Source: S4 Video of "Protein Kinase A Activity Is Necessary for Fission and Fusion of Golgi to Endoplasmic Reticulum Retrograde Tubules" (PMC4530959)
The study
The authors use fixed and live cultured mammalian cells to ask whether protein kinase A (PKA) activity has a role in retrograde transport of Golgi proteins to the endoplasmic reticulum (ER). They use brefeldin A (BFA), a fungal metabolite already known to send Golgi proteins towards the ER by way of membrane tubules, with or without PKA inhibitors.

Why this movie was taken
It is part of the live imaging of tagged Golgi proteins under BFA plus a PKA inhibitor. A living NRK cell (rat kidney fibroblast line) expresses GFP-GRASP55, a medial-Golgi matrix protein (white on black). It was treated with 5 μg/ml BFA together with 30 μM H-89, a kinase inhibitor widely used against PKA, at 37°C on a fluorescence microscope with a 60x objective. Single panel. The printed clock gives min:s after the start of treatment and runs from 19:50 to 48:30, about 10 s per frame (calculated from the clock and frame count). Scale bar 5 μm.

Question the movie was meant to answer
Where is GFP-GRASP55 during combined BFA and H-89 treatment, and how do the structures carrying it change in shape, length and position over time?

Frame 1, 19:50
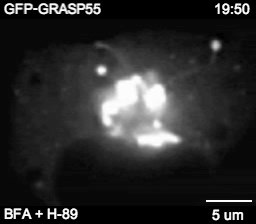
The Golgi of this NRK fibroblast is still largely in place after almost 20 minutes in BFA plus H-89. GFP-GRASP55 is concentrated in thick, partly separated ribbon pieces that form an open ring beside the nucleus, the large dark area they border. GRASP55 is a lipid-anchored protein on the cytosolic face of medial cisternae, where it helps hold stacks and ribbon together, so it reports Golgi membrane but can also come off it.

Normally, Arf1 recruits COPI coats that keep cisternae and recycling traffic in balance. BFA blocks Arf1 activation by trapping it with its exchange factor; the coats fall off, and in many cells Golgi membranes extend tubules along microtubules and fuse with the ER, often within 10–20 minutes. The experiment asks whether that route needs PKA, though H-89 also hits other kinases.

Some membrane is already being drawn out. A thin, curved tubule reaches several micrometres from the ring toward the cell edge, and a round GRASP55-rich body near the periphery carries a thin tail pointing back, with a faint line that may connect it to the Golgi. A second round body lies closer in. The weak cytoplasmic haze could be cytosolic or ER-associated GRASP55, or out-of-focus light; no ER network is resolved.

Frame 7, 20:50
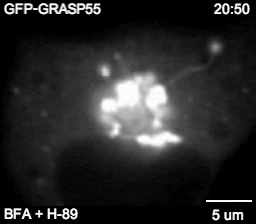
The cell keeps its Golgi membrane near the nucleus while individual tubules behave differently. The curved tubule pulled back: its tip came in by about 1.5 µm in the first 10 s, then more slowly and faintly, and a short stub with a faint knob is seen there by the end. That suits loss of a motor or microtubule grip followed by recoil under membrane tension, although tilting out of focus could contribute. This tubule shows no sign of having emptied its GRASP55 into the ER. From the end of the nucleus-side ribbon, a short, faint process about 2 µm long reaches toward the cell edge at 20:10–20:30; it is gone at 20:40, when focus also changes, so its fate is open.

The peripheral body hardly moves, and the tubule between it and the Golgi is now clear, about 6–7 µm long. This supports the earlier suspicion that the body is a swollen tubule end still tethered to the Golgi, not a free vesicle. The closer body has only become oval.

The ring pieces look more separated, but focus shifts around 20:40, as the peripheral body blurs, so real fragmentation is uncertain. No wholesale collapse into the ER has occurred.

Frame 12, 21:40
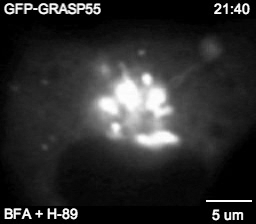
The cell still holds its GRASP55-bearing Golgi membrane beside the nucleus, and this interval shows little definite reorganization. The tethered peripheral body keeps its place and its tubule can still be followed toward the Golgi, so the connection has lasted nearly two minutes without visibly draining into the ER. Its spread into a dim disc, most abrupt in the last 10 s, is best read as focus drift, because the closer body blurs with it while other Golgi parts sharpen; it is not evidence of swelling or GRASP55 release.

The new focal level reveals a compact, rounded piece at the ring's outer edge, a side arm on a neighbouring piece and a short tubule rising from the largest piece. That tubule may be the remaining stub of the retracted one or a new extension. A small spot beyond the ring, first clear at 21:30, could be a carrier or a tubule tip; its origin is not visible. The nucleus-side ribbon stays put, so the ring's apparent break-up remains unproven.

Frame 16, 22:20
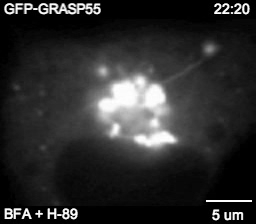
The cell keeps GFP-GRASP55 mainly on Golgi membrane beside the nucleus, with no visible surge into the ER. The peripheral body condenses again without moving, confirming that its earlier spread was focal. Its tubule goes from wavy, with a small bend near the Golgi at 22:00, to nearly straight by 22:20. The tether is probably taking up slack under tension, though refocusing also sharpens it.

The spot beyond the ring was probably a tubule tip: at 21:50 a thin, curved tail ends in a knob about 2 µm from the spot's last position. The arc then fades closer to the ring, leaving a faint spot, which fits retraction better than fusion with the ER, but a tailed carrier is possible.

The rounded outer piece settles inward between its larger neighbours, and the two left-hand pieces now touch. A faint strand also links the small left piece toward the nucleus-side ribbon, further weakening the case for fragmentation.

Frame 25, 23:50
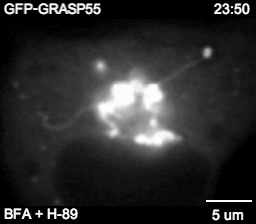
The Golgi can still put out long membrane tubules more than 22 minutes into BFA plus H-89. Only a faint stub shows on the ring's left-hand piece at 22:30, but by 22:40 a tubule about 6 µm long is in view there. A gain of several micrometres within 10 s suits a kinesin pulling membrane along a microtubule, though a change in focus could exaggerate it. By 23:10 the tip has hooked away from the nucleus, next to a small stationary spot, bringing the length to about 7 µm. The tip holds there until 23:30 and the hook starts to open by 23:50, while the shaft becomes more sinuous. The tip has probably switched tracks or stalled, leaving slack. The tubule keeps its GRASP55, with no sign of ER fusion.

The older tether also persists; its compact end body creeps about 0.5 µm inward and the tubule bows slightly, so my idea of rising tension finds no support. In the ring, a strand now joins the left-hand piece to the small one below, and the outer piece merges into a bridge between its large neighbours. Both favour a connected ribbon over fragmentation.

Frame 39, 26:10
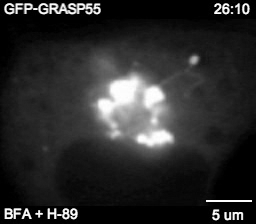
The Golgi reclaims the long tubule it had just extended. Its hook is gone by 24:00, then the tip comes in by about 5 µm in 50 s and little more than a nub remains at 24:50–25:00. The average is roughly 0.1 µm/s, and the fastest 10 s (about 0.15 µm/s) match the first tubule's recoil. Membrane tension is probably drawing it back as motors lose grip; the orderly inward movement of the tip argues against emptying into the ER.

The tethered tubule meanwhile grows a side branch. A knob appears off its shaft at 24:30, absent 10 s earlier, and by 24:50 a thin line joins it to the tether about 3 µm away. It drops from view at 25:30–25:40, then by 26:00 the branch is seen bent back toward the Golgi, so this tether can probably engage more than one microtubule. The tethered body creeps inward, then slides about 1 µm between 25:50 and 26:10, as if an anchor gave way.

The closer body gradually blurs into haze. Defocus is likeliest, although dispersal cannot be excluded. The bridge between the large pieces now shows a gap, weakening my continuity reading, but focus shifted too. Most GRASP55 remains beside the nucleus.

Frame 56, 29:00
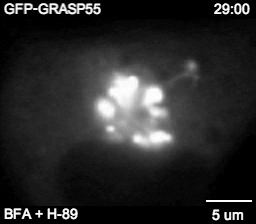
The tethered tubule keeps reeling in its end, but the retraction stops and partly reverses. The peripheral body travels about 1.4 µm toward the Golgi by 27:10, reaching the branch point, then creeps roughly 0.6 µm back outward by 28:30. Membrane tension probably wins at first, until motors or a remaining attachment regain hold. The side branch forms a clear hook until 26:40, then shortens to a roughly 2 µm arm ending in a knob at 27:10. From 27:30 its shaft is hard to follow, but the knob stays about 1.6 µm from the body through 28:20, fading only around 28:00 as focus changes, and sits slightly closer, about 1.3 µm, at 28:40–29:00. The arm is therefore probably being drawn back in slow steps with its tip still held, although a pinched-off knob waiting beside the body cannot be excluded. The shortening brings no visible ER signal.

At 28:00 the bridge between the two large Golgi pieces briefly reappears and the closer body condenses into a faint spot. Both earlier losses were therefore mainly focal, so the gap at 26:10 was weak evidence against continuity. The separate pieces at 29:00 come with another focal shift, since the peripheral body blurs.

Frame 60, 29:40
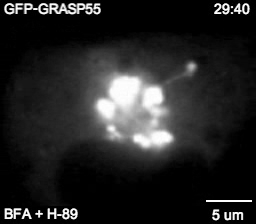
The peripheral tubule takes back what is left of its side arm while its end body stays anchored. The stub, just over 1 µm long at 29:00, shortens through 29:20 and is gone by 29:30. Because the body becomes sharper over the same period, defocus is an unlikely explanation, and the stepwise shortening favours reabsorption into the body over scission. This also strengthens my earlier reading that the longer arm was being drawn back. The main tubule changes from arched to nearly straight with the body barely moving, so it is probably under light tension, pulled toward the Golgi but held at its outer end by motors or another attachment.

Beside the nucleus, a faint strand again joins the small left piece toward the nucleus-side ribbon, and a small patch now partly fills the gap between that ribbon and the right-hand pieces. Both fit a ribbon still connected by thin membrane, though refocusing may have revealed them. The largest piece's apparent growth at 29:40 comes with a darker background, suggesting a contrast change, not GRASP55 recruitment from the cytosol.

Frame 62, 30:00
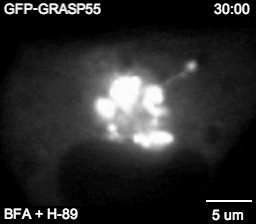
The end of the tethered tubule stays held near the cell periphery, but the tubule slackens. The end body dips about 0.4 µm toward the Golgi by 29:50 and is back near its starting place by 30:00, while the ring itself hardly moves. Meanwhile the nearly straight shaft becomes gently wavy. The light tension I inferred at 29:40 was therefore brief at most; motors and membrane tension are probably still in a shifting balance. A small thickening also appears on the shaft just inside the body. It could be membrane gathering at a bend or another side branch starting, and nothing shows it detaching.

In the ring, the right-hand piece now runs into the small patch below it, and the two parts of the nucleus-side ribbon look more fully joined. This fits a connected ribbon, but the whole cell also brightens, so saturation may be closing narrow gaps. That general brightening is no evidence of GRASP55 reaching the ER, because the Golgi pieces do not dim.

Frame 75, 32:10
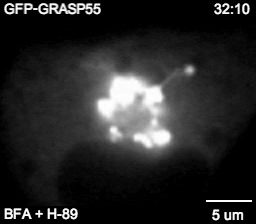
The thickening at 30:00 was probably a new side branch starting, because a spur stands there at 30:20 and lengthens to nearly 3 µm by 30:40–31:10. It then shortens to about 2 µm at 31:30 and a stub with a faint knob at 31:50, and is gone by 32:10, leaving a kink in the shaft. A motor probably pulled membrane along a crossing microtubule before tension reabsorbed it. The peripheral body slips about 0.5 µm inward but stays tethered, and no ER signal follows the branch's loss.

The largest Golgi piece also shows a short, faint tubule away from the nucleus from 31:10 to 31:50. By 32:10 it is lost in haze, so retraction and defocus cannot be separated.

The bridge between the two large pieces builds from a thin strand at 31:10 to a broad band at 32:10, as the inward-pointing end of the largest piece shortens. The peripheral body sharpens in step from 31:20, so a change of focal depth explains this better than membrane moving along the ribbon. The nucleus-side ribbon instead shows a deeper notch, so its apparent joining at 30:00 was probably partly saturation.

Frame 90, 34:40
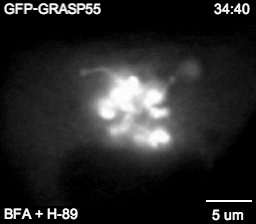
The Golgi sends out and begins to reclaim another tubule, still with no sign of merging into the ER almost 35 minutes into treatment. From the largest piece, a faint tubule at 33:00 arcs away and hooks back toward the nucleus by 33:50, about 7 µm long. By 34:10 the hook has shortened, and by 34:40 about 4 µm remains, ending in a small knob. A motor probably carried the tip around a curved microtubule before membrane tension drew it back, at up to about 0.1 µm/s; the inward-moving tip again argues against emptying into the ER. This tubule grows from the haze seen at 32:10, so the earlier one there may have been out of focus, not retracted.

Across the ring's centre, a diffuse band becomes a strand running toward the small left piece, favouring a connected ribbon. The bridge between the large pieces opens by 33:30, but the peripheral body blurs in place as focus shifts, so the opening is probably focal and not a break.

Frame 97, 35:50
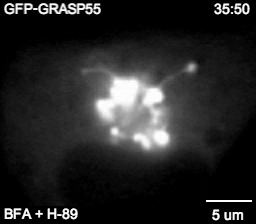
The Golgi stops reclaiming its newest tubule: the one from the largest piece holds at about 4 µm for the whole 70 s, its tip fixed. Motors or another attachment at the tip are probably balancing membrane tension, so the retraction I described was a pause-prone process, not a steady recoil. The tubule keeps its GRASP55, with no sign of ER fusion.

The peripheral body condenses almost in place from 35:10, showing that its haze was focal, and its tether again runs clearly to the right-hand large piece.

That same refocusing accounts for much of the ring's new look, including the fading central strand, the small left piece becoming a compact spot and the cleft between the large pieces. From 35:10 to 35:50 the lower right-hand piece also thins into an irregular strand toward the nucleus-side ribbon, while that ribbon separates into a curved and a round part. The peripheral body is still sharpening over those 40 s, so these changes cannot be told from further focal drift, and neither remodelling nor fragmentation is shown.

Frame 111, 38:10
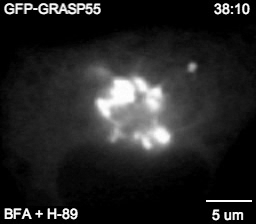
The Golgi holds its overall arrangement past 38 minutes, and most of the apparent remodelling follows focus. The bridge between the two large pieces shows when the peripheral body is sharp (36:10, 37:50, 38:10) and vanishes when that body blurs (36:40–37:00). It therefore probably persists at another depth, favouring a connected ribbon. The strand below the right-hand piece thickens and thins in the opposite phase, thinnest when the bridge is strongest, so it too is probably changing with focal depth and not being remodelled.

The tubule from the largest piece fades and returns with its tip fixed through 37:00, so its anchor holds; its broad, hazy look at 38:10 is probably defocus. The peripheral body also stays put, but its tether, continuous at 37:50, is nearly lost at 38:10. Scission is possible, though a sloping tubule leaving focus explains it as well.

At 38:10 a thin strand joins the left-hand piece to the small one, now branched, and a faint line leaves the round nucleus-side piece toward the periphery, either a new tubule or one newly in focus. No ER signal builds up.

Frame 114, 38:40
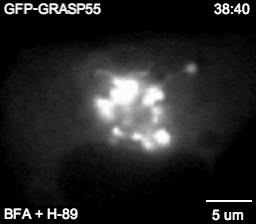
The peripheral body is still tethered to the Golgi: by 38:30 its tubule again runs unbroken from the right-hand large piece, so the near loss at 38:10 was defocus and not scission. The body barely shifts, so its outer anchor holds.

Most other changes come as one step between 38:20 and 38:30, pointing to another focal shift. The bridge between the large pieces vanishes as the body softens, as in earlier cycles, while a beaded strand appears below the right-hand piece and the small left piece condenses. The line from the round nucleus-side piece, clearer at 38:20, also disappears, leaving its fate open.

The largest piece's hazy tubule resolves into a thin line, confirming that its broad look was focal; its tip may retract by about 1 µm by 38:40, though it is faint. A second thin tubule now skirts that piece's outer edge toward the tether, either newly extended or newly in focus. GRASP55 remains on Golgi membrane, with no resolved ER network.

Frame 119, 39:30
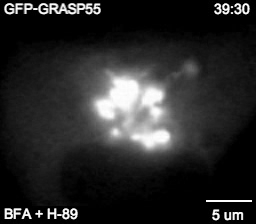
The Golgi keeps reclaiming the tubule from its largest piece. The tubule's tip moves inward through most of the interval, by about 1 µm in 50 s, while the outer bend disappears and a short, straight spike remains. This confirms the retraction I suspected at 38:40. At roughly 0.02 µm/s it is slower than earlier withdrawals, probably because motors or attachments resist membrane tension. The second tubule swings from skirting that piece to pointing obliquely outward, so it probably still has a hold farther out.

The peripheral body stays anchored, but by 39:10 its tether becomes kinked near the body and remains so, suggesting renewed slack. The body's simultaneous spread is probably defocus, as in earlier cycles.

The round and curved nucleus-side pieces join by 39:30, and a strand across the ring strengthens. Both fit a connected ribbon, although the focal shift and brighter Golgi could close narrow gaps. Neither tubule shows a release of GRASP55 into a resolved ER network.

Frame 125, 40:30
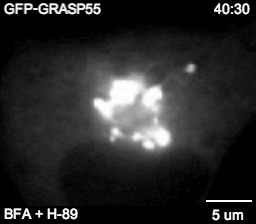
The Golgi still holds its GRASP55 beside the nucleus past 40 minutes, and its long tether stays anchored. Most changes arrive as one step between 40:00 and 40:10, when the peripheral body condenses without moving, so another focal shift explains much of them. The tether's kinked outer part becomes a smooth arc in that step and looks nearly straight, though faint, by 40:30. Slack may have been taken up, but the renewed slack I described is now less certain.

The nucleus-side ribbon resolves into separate lobes and the cross-ring strand dissolves into haze, so the joining I noted at 39:30 was probably blur. The bridge between the large pieces does not clearly return with the sharp body, weakening my view that it simply persists at another depth.

The largest piece's spike barely shortens before 40:00, then disappears with the shift, so its complete retraction is unproven. The second tubule persists as a thin oblique line, probably still held at its tip. No ER network appears.

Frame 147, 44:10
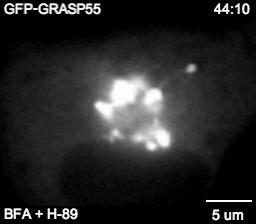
The Golgi stays in a slow holding phase past 44 minutes, with GRASP55 still beside the nucleus and no resolved ER network. The peripheral body hardly moves, and its tether is a clear, gentle arc through most of the interval. Its outer anchor is therefore stable, probably with little slack.

The oblique tubule loses roughly 1 µm by 41:10, then persists as a short spike until 43:30. This weakens my idea of a firm hold farther out: its tip probably slipped before meeting new resistance. By 44:10 the spike is lost beside a hazy lobe reaching from the largest piece toward its neighbour. That lobe may be the returning bridge or membrane gathering there, but the bead below the right-hand piece blurs too, so refocusing is likely involved.

Two nucleus-side lobes look fused at 42:20 and separate again by 43:00, which fits flexible, closely apposed membranes, or blur, better than lasting fragmentation.

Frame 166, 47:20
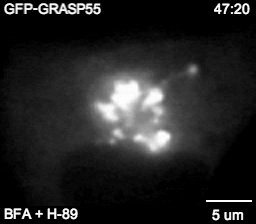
The Golgi remains a cluster of GRASP55-rich pieces beside the nucleus past 47 minutes, and this interval brings no clear new tubule or resolved ER network. The peripheral body stays within about 0.3 µm of its place, and its tether can again be followed to the right-hand large piece by 45:50. This membrane has therefore stayed attached for most of the movie without visibly emptying, so a lasting tubule does not by itself drain the Golgi in this cell, though no ER marker reports whether its end has docked there.

The hazy lobe beside the largest piece sharpens by 45:10 into a compact, elongated element reaching toward its neighbour, while the small left piece blurs. By 45:50 the pattern reverses: the element disappears and the small left piece resolves into two spots. The Golgi therefore probably spans several depths, with this element as part of the recurring bridge. That restores some support for the bridge I doubted at 40:30, although a narrow gap leaves full continuity unproven.

By 47:20 a faint strand runs from the largest piece into the ring, either redistributed membrane or another focal level.

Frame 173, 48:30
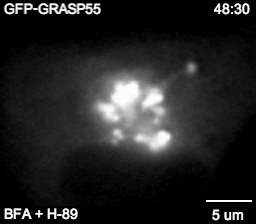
The Golgi ends the movie as it has spent its last minutes: GRASP55 stays in a cluster of pieces beside the nucleus, with one long tubule still held out. The strand from the largest piece into the ring dissolves into haze at 47:30 and returns at 48:30, as the left-hand piece's lower lobe fades and reappears and the nucleus-side ribbon sharpens, then blurs. This reversal favours a focal level over the membrane redistribution I had kept open. The peripheral body moves only about 0.25 µm and its tether can still be followed, so that attachment outlasts almost 29 minutes of recording.

BFA with H-89 thus left this cell able to extend tubules, while most visible ones shortened or stayed anchored and none visibly emptied into the ER. In a companion NRK cell given BFA alone, GFP-GRASP55 also enters tubules, but the bright Golgi then empties between about 8:00 and 9:25. The retention here therefore points to a step after tubule formation, such as scission from the Golgi or fusion with the ER. Nothing in this movie marks either step, and H-89's other targets leave PKA as only the probable cause.

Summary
BFA blocks Arf1 activation and strips COPI coats, after which Golgi membrane often tubulates along microtubules and fuses with the ER. Here, with H-89 present, Golgi membrane stays beside the nucleus from 19:50 to 48:30, as thick GRASP55-rich pieces arranged in a ring. The Golgi still sends out tubules: one is about 6 µm long by 22:40 and 7 µm by 23:10, and another reaches about 7 µm by 33:50. The first is reclaimed by about 25:00. The second pauses near 4 µm, shortens again by 39:30, then disappears during a focal shift. Motors probably pull these tubules out and membrane tension draws them back.

One tubule, ending in a round body, lasts throughout. Its reach falls from about 6–7 to 4 µm, mostly in a slide at 25:50–27:10, then changes little for 21 minutes. Side branches grow from it and are drawn back at 24:30–29:30 and 30:20–32:10. The nucleus-side ribbon changes from a bar to lobes. Much other apparent breaking and joining, including the bridge between the two large pieces, followed focus, so fragmentation is unproven.

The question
The movie answers partly. Location and tubule behaviour are clear: GRASP55 stays mainly in perinuclear Golgi pieces (compare 19:50, 39:30 and 48:30), while tubules extend, retract or stay anchored (22:40–25:00, 33:00–39:30), and the tethered body moves inward (19:50, 26:10, 27:10). No ER network appears.

Companion movies give this retention meaning. With BFA alone, a GFP-GRASP55 cell makes tubules and loses its bright Golgi by 9:25, so persistence of a matrix protein in remnants under BFA, as known for GRASP65 and GM130 (PMC4701983), is an unlikely full explanation. With BFA and the PKA inhibitor myr-PKI, a Golgi ribbon with a long tubule lasts to 51:00, much as here, which supports PKA over H-89's other targets. These are single cells, the first 20 minutes are missing here, and GRASP55 is peripheral, so the blocked step is not identified. Changes in the ring's connections are unclear because of focus and saturation.

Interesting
1. The tethered tubule keeps a round, GRASP55-rich end while its anchor slips and then holds. A knobbed tubule also persists in another BFA plus H-89 cell. The end could be docked at the ER without fusing, or be a swollen tip held by motors on a tubule that cannot pinch off; in a companion H-89-withdrawal movie a tubule appears to split at about 62:00. Persistence is certain; the cause is a guess. Test with an ER or ER-exit-site marker, bleaching of the body to check membrane continuity, and correlative electron microscopy.

2. Tubules withdraw in bursts and pauses. The first tubule, the 7 µm one and the hooked one all come in at about 0.1–0.15 µm/s at their fastest, but the last shortens at only 0.02 µm/s after holding still for minutes. Tip attachments probably resist a similar membrane tension to varying degrees. I am moderately sure, given focal drift. Test with labelled microtubules and kinesin, acute nocodazole, and z-stacks.

3. The nucleus-side ribbon becomes lobed, more than focus alone probably explains, with low to moderate confidence. It could be slow cisternal remodelling or partial vesiculation. Test with unsaturated z-stacks, a transmembrane Golgi enzyme, bleaching between lobes, and an H-89-only control.

